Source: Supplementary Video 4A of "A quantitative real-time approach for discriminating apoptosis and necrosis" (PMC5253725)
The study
The authors build a human U251 cell line (called neuroblastoma in the paper) that stably carries two fluorescent probes, and film it under various drugs to follow the fate of single living cells.

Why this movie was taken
It tests the two-probe line with hydrogen peroxide (H2O2, 2.5 mM). One probe, ECFP-DEVD-EYFP, is a soluble FRET sensor; when active caspases cut its DEVD linker, FRET falls and ECFP (blue) rises relative to EYFP. The other, Mito-DsRed (red), is a non-soluble marker targeted to mitochondria. The single panel appears to be the merged ECFP/EYFP/DsRed confocal view, with intact sensor looking green; the companion 4B is probably the ratio view. The stated imaging interval is 15 min. The printed clock runs from 0:00:00 to 36:30:03, read as h:min:s. Whether the first frame is exactly at drug addition is not stated. Scale bar 50 µm.

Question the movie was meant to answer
How do the sensor signal and the mitochondrial signal of each cell behave over time in H2O2, and does the sensor colour change?

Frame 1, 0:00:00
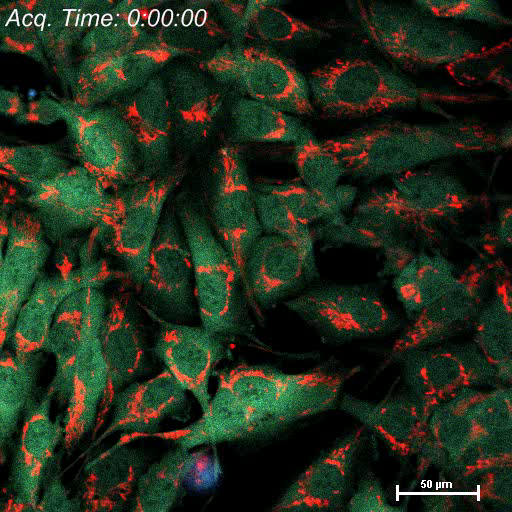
These are adherent human U251 cells, a line usually classed as glioma, each carrying two reporters that together separate two ways of dying. The soluble ECFP-DEVD-EYFP sensor transfers energy between its fluorophores until active caspases cut the linker, so a rise of ECFP relative to EYFP reports apoptosis. Mito-DsRed is held in mitochondria. If the plasma membrane ruptures without caspase activation, the cell should lose its soluble sensor uncut while keeping the mitochondrial marker, which is the signature of necrosis.

Peroxide enters cells readily, and catalase and peroxidases normally clear it. A dose of 2.5 mM probably overwhelms them, damaging DNA, lipids and thiol proteins. In other cells, oxidative stress can block apoptosis by oxidising caspase thiols (PMC11381522), so either route is possible here.

For now nearly all cells look alive and intact. They are spread, elongated and nearly confluent, and uncleaved sensor fills both cytoplasm and nucleus, so their membranes are holding it. Mitochondria form clumped and thread-like networks around nuclei and into processes. Sensor brightness differs between cells, probably reflecting expression and thickness. Two objects are already ECFP-dominated: one small, rounded cell at the lower edge and a speck of a few micrometres beside the upper-left gap. In the companion ratio view both read about 1.1 to 1.2, against about 0.45 in their neighbours, so they are probably a spontaneous apoptotic cell and a fragment of another.

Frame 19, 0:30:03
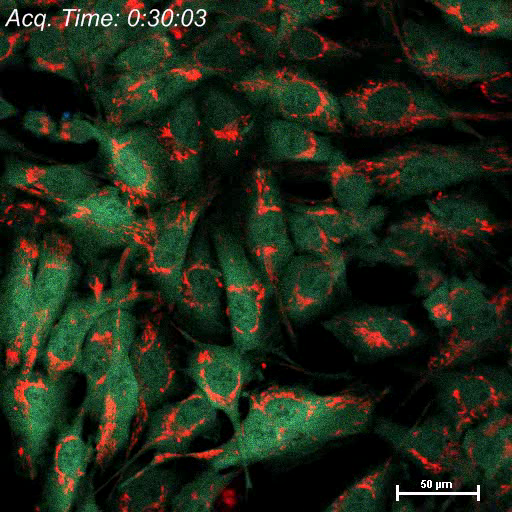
The population is still holding out against peroxide after half an hour: sensor remains uncut and enclosed in cytoplasm and nucleus, so neither widespread caspase activation nor membrane rupture has begun. The cells have shifted together through stage drift, not by migrating.

Within them, mitochondria keep almost the same arcs and clumps around each nucleus, and cell outlines barely change. Healthy mitochondria usually rearrange noticeably over this time, so transport and cell motility may already be slowed. In other cells, peroxide is known to arrest mitochondrial movement, but two time points cannot prove it here.

The one clear change is in the already dying cell at the lower edge, which has lost its ECFP signal but kept a compact Mito-DsRed remnant. Its membrane has probably failed, letting soluble sensor escape while mitochondria stay behind. That would be secondary necrosis after apoptosis, though a change in focus could contribute. Its early ECFP-rich state sets it apart from its neighbours.

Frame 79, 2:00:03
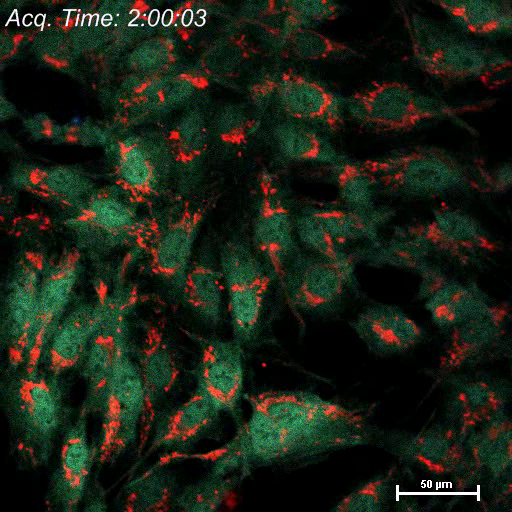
The cells are now being visibly injured, yet their caspase sensor is still uncut. Over these 90 minutes the sensor gradually dims in the outer cytoplasm and thin processes, so nuclei stand out more sharply, while no cell turns ECFP-rich. Some cells are also drawing in: the spindle-shaped cell beside the open gap on the right has lost its pointed end and become oval. Oxidative damage to actin and adhesions, with falling ATP, probably lets the cell edges retract and thin. Slow sensor leakage, bleaching or focal drift could add to the dimming, but nuclei still hold sensor, so outright membrane rupture has not occurred.

Mitochondria have begun to break up, with thread-like stretches becoming rows of beads while the main clumps keep their places around nuclei. That lasting immobility strengthens the case for arrested transport. In other cells, peroxide drives fission and swelling of mitochondria; either could produce these beads.

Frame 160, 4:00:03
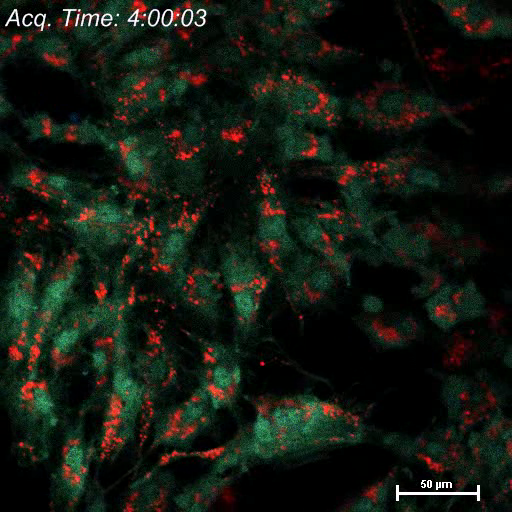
Peroxide injury is now turning into cell death, and it looks more necrotic than apoptotic. The first half hour changes little. Nuclei then visibly shrink and lose their clear nucleolar pattern; in the cells that could be followed, the sensor-bright nuclear area falls by roughly a third to two thirds by 3:30 to 4:00, which suggests chromatin condensation. Condensation occurs in both kinds of death, and no cell turns clearly ECFP-rich, so the shrinkage seems to proceed without strong caspase activity.

Near the upper right, one cell has already lost almost all its sensor by 3:30 while its Mito-DsRed granules stay in place, the pattern expected when its membrane ruptures. In the last half hour, the oval cell beside the gap loses about half its sensor and gains a round, sensor-filled bulge free of mitochondria. This is probably a membrane bleb, formed where the weakened cortex lets cytosol push the membrane outward.

Mitochondrial beading has spread to most cells as separate granules, still parked in their old positions, consistent with fragmentation without transport. In other human cells, peroxide fragments mitochondria by disabling OPA1-mediated fusion (PMC6272060), which may apply here.

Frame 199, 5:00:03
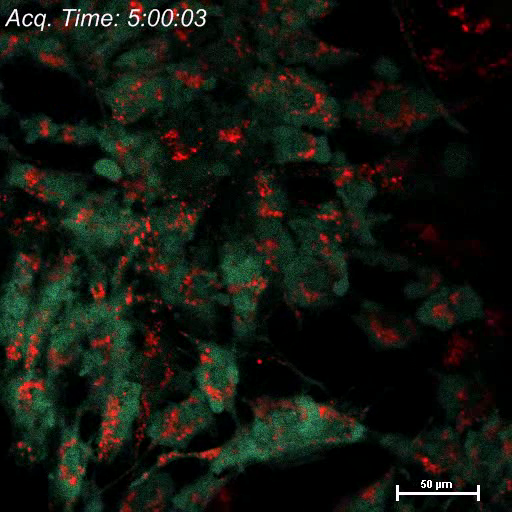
Necrotic injury is spreading through the population, with cells now swelling, blebbing and in places rupturing. In the first half hour the top right corner cell loses its sensor while its mitochondria stay sharp and in place. That argues for membrane rupture rather than loss of focus. A cell near the right edge also fades to little more than Mito-DsRed. A large mitochondria-free bleb appears near the upper right at 4:30 and fades by 5:00, while a long cell nearby empties; the oval cell's bleb dims and shrinks to a faint remnant. Such blebs probably leak or burst soon after they form.

New rounded, mitochondria-free blebs bulge from several other cells; one on the left is conspicuous only in the last half hour. Over the same period, nuclei blend into the cytoplasm as sensor evens out between them. Sodium and water entry could swell and thicken the cytoplasm, as in other necrotic cells where osmotic pressure lifts membrane off a disrupted cytoskeleton (PMC3513597), or the nuclear envelope may have become leaky; a focal shift could contribute.

No cell turns ECFP-rich, so caspases still appear inactive. Mitochondrial fragments hold their positions, though many look coarser and blurred, possibly from swelling.

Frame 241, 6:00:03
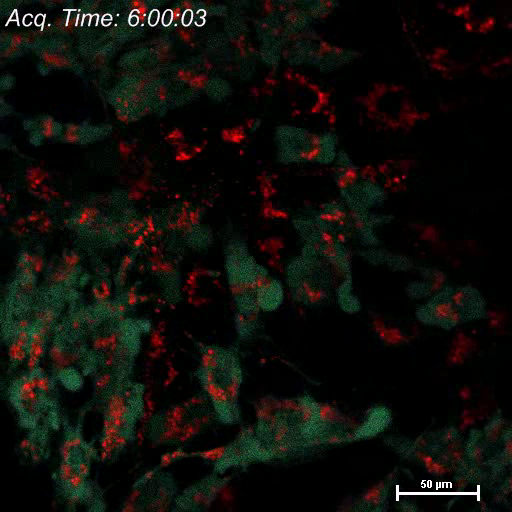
Membrane rupture now sweeps through much of the population, and cells form blebs before they fail. In the first half hour, sensor-filled lobes swell from several cells, including the tip of the long spindle cell near the bottom and the side of a central cell. Osmotic pressure probably drives cytosol through weakened cortex there. One upper-right cell loses its sensor in this phase, leaving a ring of mitochondria around an empty nucleus.

Losses accelerate in the second half hour. Several cells at centre, upper middle and left go nearly dark in cytoplasm and nucleus, while their mitochondria stay in place. The conspicuous left bleb disappears as the cell area beside it empties, suggesting that they shared cytosol. Neighbours remain filled, so cells probably fail individually as their repair and ion-pumping reserves run out. Even the survivors dim, by about a tenth to a third over the hour, so slow leakage or fluorophore damage probably begins before outright failure.

No ECFP-rich stage is visible before sensor loss, and in the companion ratio view filled cells stay at about 0.45, far below the 1.1 of the cell that was ECFP-rich at the start. That strengthens the case for primary necrosis, although a brief stage could fall between images.

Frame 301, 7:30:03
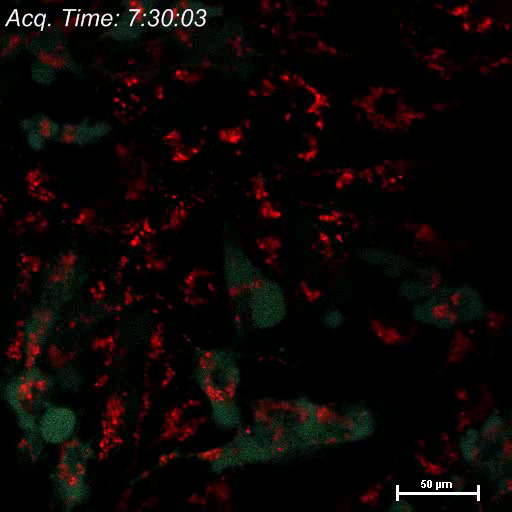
Most of the remaining cells now fail one after another, leaving only a scattered minority still holding sensor. In the first half hour, the broad upper-left cell empties and the box-shaped cell below the upper-right mitochondrial arc dims; by 7:00 the latter is empty too. The left cluster fades steadily instead, losing about three quarters of its sensor over the 90 minutes. Partly emptied cells suggest leakage over tens of minutes, probably through limited membrane lesions rather than instant bursting.

Blebs have different fates. The bleb on the central cell keeps swelling, and a second lower-left bleb appears at 6:30 and grows to about 20 µm across by 7:30, while the earlier one beside it fades out; the growth is consistent with continuing water entry. Right of centre, a bleb outlasts its emptied body as a faint, separate sphere, so it probably pinched off and sealed. The spindle cell loses its terminal bleb yet stays filled, though about a third dimmer, suggesting retraction, or shedding followed by resealing.

Emptied cells keep granular mitochondria in place and show no visible ECFP-rich stage, so the pattern remains that of primary necrosis.

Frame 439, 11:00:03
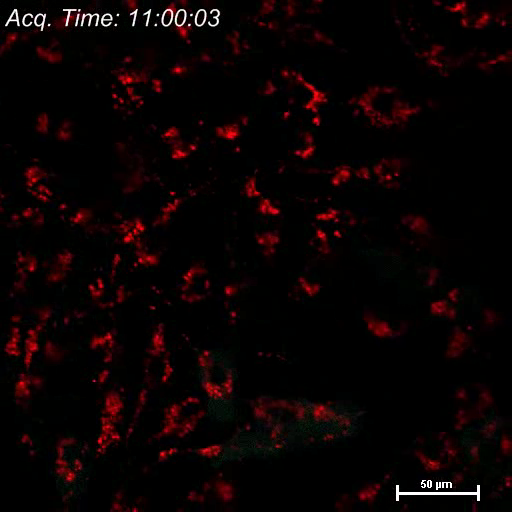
The last survivors are now losing their membrane barrier, some within an hour and others slowly. The central cell and its attached bleb dim together and hold only a trace by 8:30, so they probably still shared cytosol. The lower-left bleb enlarges until about 8:30 while its cell body empties, but its sensor already falls from about 8:00 and is almost gone by 9:30. It probably kept taking in water as a partly separate compartment while leaking. The upper-left pair holds out until 8:30, then empties within the hour. The small sphere right of centre is down to a trace by 8:30, so any seal there was temporary. The lobed cell group right of the gap fades gradually.

By 11:00 faint sensor remains mainly in the spindle cell, its neighbour, the lower-left cell and the lower-right corner. These separate cells decline side by side, halving about every two hours, which suggests a shared slow process: small lesions, or gradual fluorophore damage. Bleaching is less likely, because surviving cells in a companion movie of this line keep their sensor for 36 hours.

Mito-DsRed granules stay parked, probably trapped within organelle remnants on a collapsed cytoskeleton. The upper-left pair is slightly more ECFP-weighted than others, with a ratio of about 0.48, but it was equally so at 2:00. No cell shows a clear ECFP rise, so primary necrosis still fits best.

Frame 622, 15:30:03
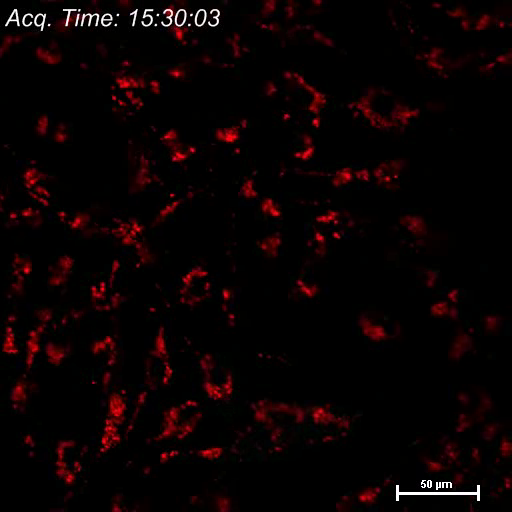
The last cells now finish emptying, so across the field the plasma membrane no longer holds back soluble protein. The spindle cell, its neighbour and the lower-left cell fade together, all to about 5% of their 5:00 level by 13:00 and to a barely detectable trace by 15:30. No one cell outlasts the others, although the large spindle cell's trace is the easiest to see. This slow tail, after the main loss, probably reflects diffusion through small lesions or out of a crosslinked cytoplasm; some sensor may stay bound inside, and gradual fluorophore damage could give the same parallel fading. No ECFP rise appears as they empty, but so little sensor remains that late cleavage would be hard to detect.

Mito-DsRed granules keep their rings and clusters around the vacant nuclei, so the corpses remain attached and their organelle remnants have not dispersed. The cluster beside the gap and a few at lower left creep 2 to 3 µm against their neighbours, probably as slack corpses settle. DsRed is known to be a stable, tetrameric protein, so its persistence reports retained material, not working mitochondria. One blurred cluster at lower left brightens gradually, probably as its corpse settles into focus.

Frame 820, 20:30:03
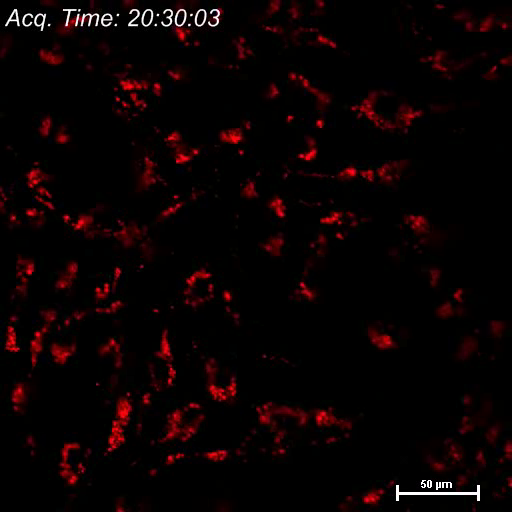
The population is now a field of attached corpses, and little changes over these five hours. The spindle cell's last trace of sensor sinks to background, and no cell regains sensor or shows ECFP. With the soluble probe gone, the caspase reading has effectively ended: absence of ECFP now cannot rule out late cleavage.

Mito-DsRed granules keep nearly the same rings, arcs and rows, apart from a shared stage drift. Living mitochondria would not stay parked this long, so this supports inert organelle remnants held in a probably crosslinked, collapsed cytoplasm. The main exception is the cluster beside the gap, which slips nearly 4 µm against its steady neighbours between about 19:00 and 20:30. No cell holding sensor is left to move it, so this is probably passive slippage of a loosely held corpse.

Other local changes are in sharpness and go in both directions: a thin process at lower left fades progressively to a few granules, and a left-of-centre cluster blurs, while a curved row at lower left sharpens. Corpses probably sag or loosen slightly through the focal plane, although local breakdown could also remove marker from the process. The lack of general Mito-DsRed loss argues against widespread disintegration or strong DsRed bleaching.

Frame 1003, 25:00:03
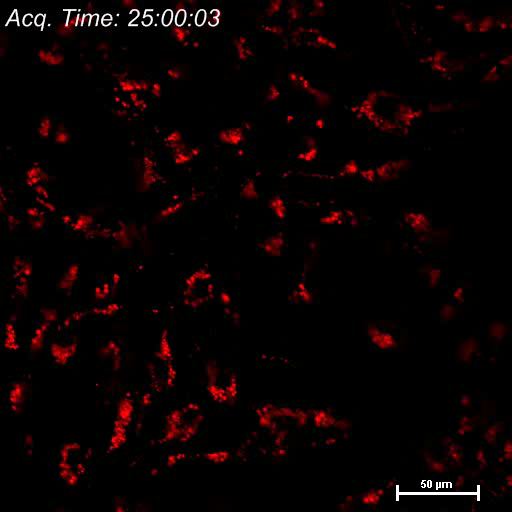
The dead cells remain a stable, attached layer over these four and a half hours, with no sensor returning and no detectable ECFP. Their Mito-DsRed granules keep the same rings around vacant nuclei and the same rows along former processes, so neither general detachment nor general breakdown of the mitochondrial remnants has begun.

The few changes are slow, local and opposite in direction. The cluster beside the gap creeps a little farther until about 22:00, then returns roughly 2 µm by 24:00, as expected for a corpse still tethered but free to rock. The left-of-centre cluster continues to blur, and the granules trailing above a cluster just right of centre fade, as does a small cluster near the right edge. Meanwhile, a curved row of granules at lower left becomes sharper and more continuous. Slight settling of corpses through the focal plane probably explains most of this, although local proteolysis could remove some marker.

Such persistence fits a cytoplasm fixed in place by oxidative crosslinking, perhaps with proteases and other degradative enzymes also inactivated, but the movie does not test either idea.

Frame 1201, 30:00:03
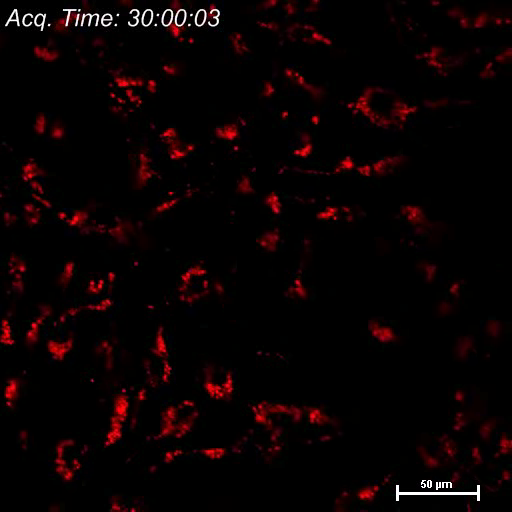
The corpses stay attached and almost unchanged over these five hours: no cell regains sensor, no ECFP appears, and Mito-DsRed granules keep their rings around vacant nuclei and rows along former processes, apart from a common stage drift. The cluster beside the gap continues to creep by about 3 µm, still without leaving its place.

The few other local changes are now mostly losses. One small cluster at lower left dims and softens gradually, while a compact granule group beside the central ring stays bright until about 29:00 and is clearly fainter and blurred by 30:00. The gradual loss could be slow proteolysis or sagging out of focus. The later one looks more like a fragment shifting or loosening, since the neighbouring ring remains well defined.

The corpses also persist because nothing clears them. In tissue, phagocytes and living neighbours would engulf such remains, but here no cell with intact sensor survives to do so. The remnants are therefore left to slow chemical and enzymatic decay, which has removed little Mito-DsRed so far.

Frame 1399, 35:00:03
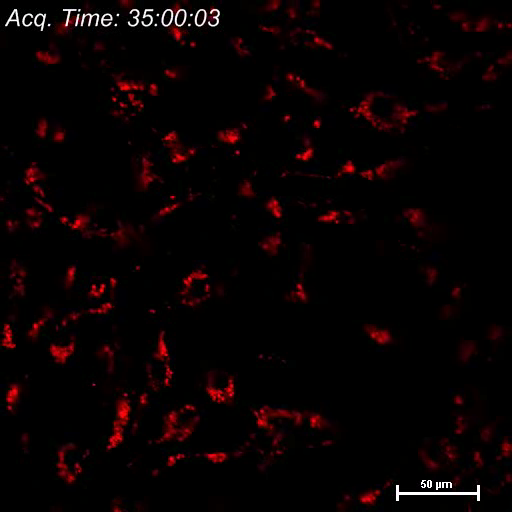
The corpses barely change over these five hours: no sensor returns, no ECFP appears, and Mito-DsRed granules keep their rings around vacant nuclei and rows along former processes, after allowing for a common stage drift.

One corpse is loosely held. The Mito-DsRed cluster beside the open gap slides about 2 µm between 31:30 and 32:30 and another micrometre more slowly by 35:00, back along the path it crept over the previous hours. No living cell shows intact sensor, and the movement reverses rather than progresses, so this is probably a corpse rocking passively on weakened adhesions or a collapsed cytoskeleton, not migration. The granule group beside the central ring fades further, consistent with continued loosening, focal loss or slow proteolysis.

The remnants' endurance completes the two-probe contrast: cells lost their soluble sensor within hours without a visible ECFP-rich stage, while mitochondria-bound marker stayed more than a day. The companion ratio view agrees, staying near 0.4 to 0.5 in cells still well filled. That supports primary necrosis for most cells, although very brief caspase activity between images cannot be excluded.

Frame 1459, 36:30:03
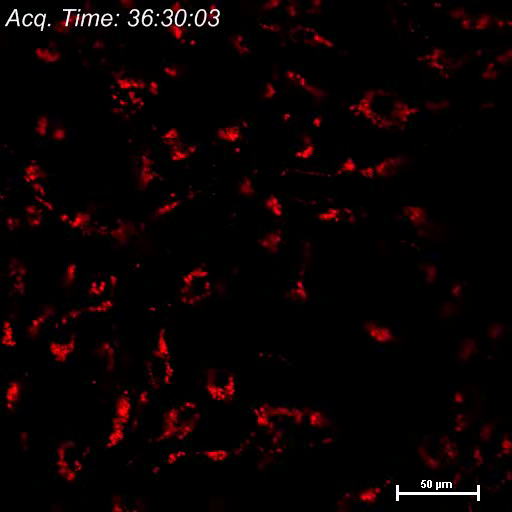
The corpses do not visibly change over the last 90 minutes. Mito-DsRed granules keep the same rings around vacant nuclei and rows along former processes, moving only with a shared stage shift, and no sensor or ECFP returns. The cluster beside the gap, which had slipped earlier, now holds its place among its neighbours, so its movements were probably small, local rocking rather than the start of general detachment.

The movie therefore ends with an answer to its question. Apart from one cell and one small fragment that were already ECFP-rich at the start, cells lost their soluble sensor at staggered times, mostly between about 3:30 and 9:30 with faint traces to about 15:30, without a visible ECFP-rich stage, while mitochondrial marker remained in the corpses. Peroxide injury probably broke the membrane barrier before caspases could act strongly, which fits primary necrosis. The companion ratio view supports this, since cells still well filled stayed near 0.4 to 0.5 while the ECFP-rich cell read about 1.1; only cleavage that was weak, or brief enough to fall between images, would be missed.

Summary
U251 cells carry a soluble caspase sensor and a marker held in mitochondria, so a cell that ruptures without caspase activity should lose uncut sensor but keep Mito-DsRed. At 0:00 nearly all cells are spread and filled with sensor; one rounded cell and one small fragment are already ECFP-rich. By 2:00 peroxide-treated cells thin at their edges and their mitochondria begin to bead. By 4:00 nuclei have shrunk, mitochondria are granular and the first cells have lost sensor. From 5:00 to 8:30 many cells swell or bleb, and most empty one by one, probably as ion balance and membrane repair fail; the area still holding sensor falls by more than half between 5:00 and 6:30 and is below a tenth of its starting value by 8:30. The spindle cell, its neighbour and a lower-left cell fade together, halving about every two hours, to a trace by about 15:30. Until 36:30 the corpses stay attached, with Mito-DsRed granules around vacant nuclei, minor local fading, and one cluster beside the gap that slips and creeps back by a few micrometres. The cytoplasm is possibly held in place by oxidative crosslinking.

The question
In each cell that could be followed, the soluble sensor dims and then disappears, at staggered times mostly between 3:30 and 9:30, with faint traces to about 15:30. Mito-DsRed changes from threads to granules but largely stays in place to 36:30. Apart from the cell and fragment that were ECFP-rich at 0:00, no cell shows a clear shift to ECFP before losing its sensor. The companion ratio view agrees: cells still well filled stay near 0.4 to 0.5, while the ECFP-rich cell reads about 1.1. The movie answers the signal question clearly: compare 0:00, 4:00, 8:30 and 36:30. The pattern supports primary necrosis, as reported for peroxide in retinal pigment epithelial cells, where caspase-3 stayed inactive and caspase inhibition did not protect (PMC5386356). Weak cleavage, or cleavage brief enough to fall between the half-hourly images shown, could still be missed, and there is no untreated control or independent membrane-integrity dye here.

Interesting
1. Nuclei shrink by 4:00 without a clear ECFP rise. Peroxide may condense chromatin without caspases, perhaps through PARP-driven death. I am fairly sure of the shrinkage but unsure of the cause. A DNA dye, with PARP or caspase inhibitors, would test it.

2. Mitochondria fragment while cells still hold sensor, and the pieces stay parked. Mitochondrial injury may precede and promote membrane failure through ATP loss. I am confident of the order, but not that one causes the other. Imaging membrane potential and ATP, with Drp1 or cyclophilin D blocked, would separate fission from swelling and test causality.

3. Neighbours empty hours apart, some within an hour and others gradually, and blebs sometimes outlast their cell bodies. Cells may differ in antioxidant or repair capacity, and blebs may seal temporarily. The slowest cells, although separate, fade in parallel, so their tail may reflect a shared process such as similar small lesions or fluorophore damage. Bleaching is less likely, since survivors in a companion movie stay bright for 36 hours. I am confident of the staggering and the parallel tail but less so of sealing. Normalised sensor curves with a membrane-impermeant dye, catalase or glutathione manipulation, and photobleaching of blebs would test these ideas.

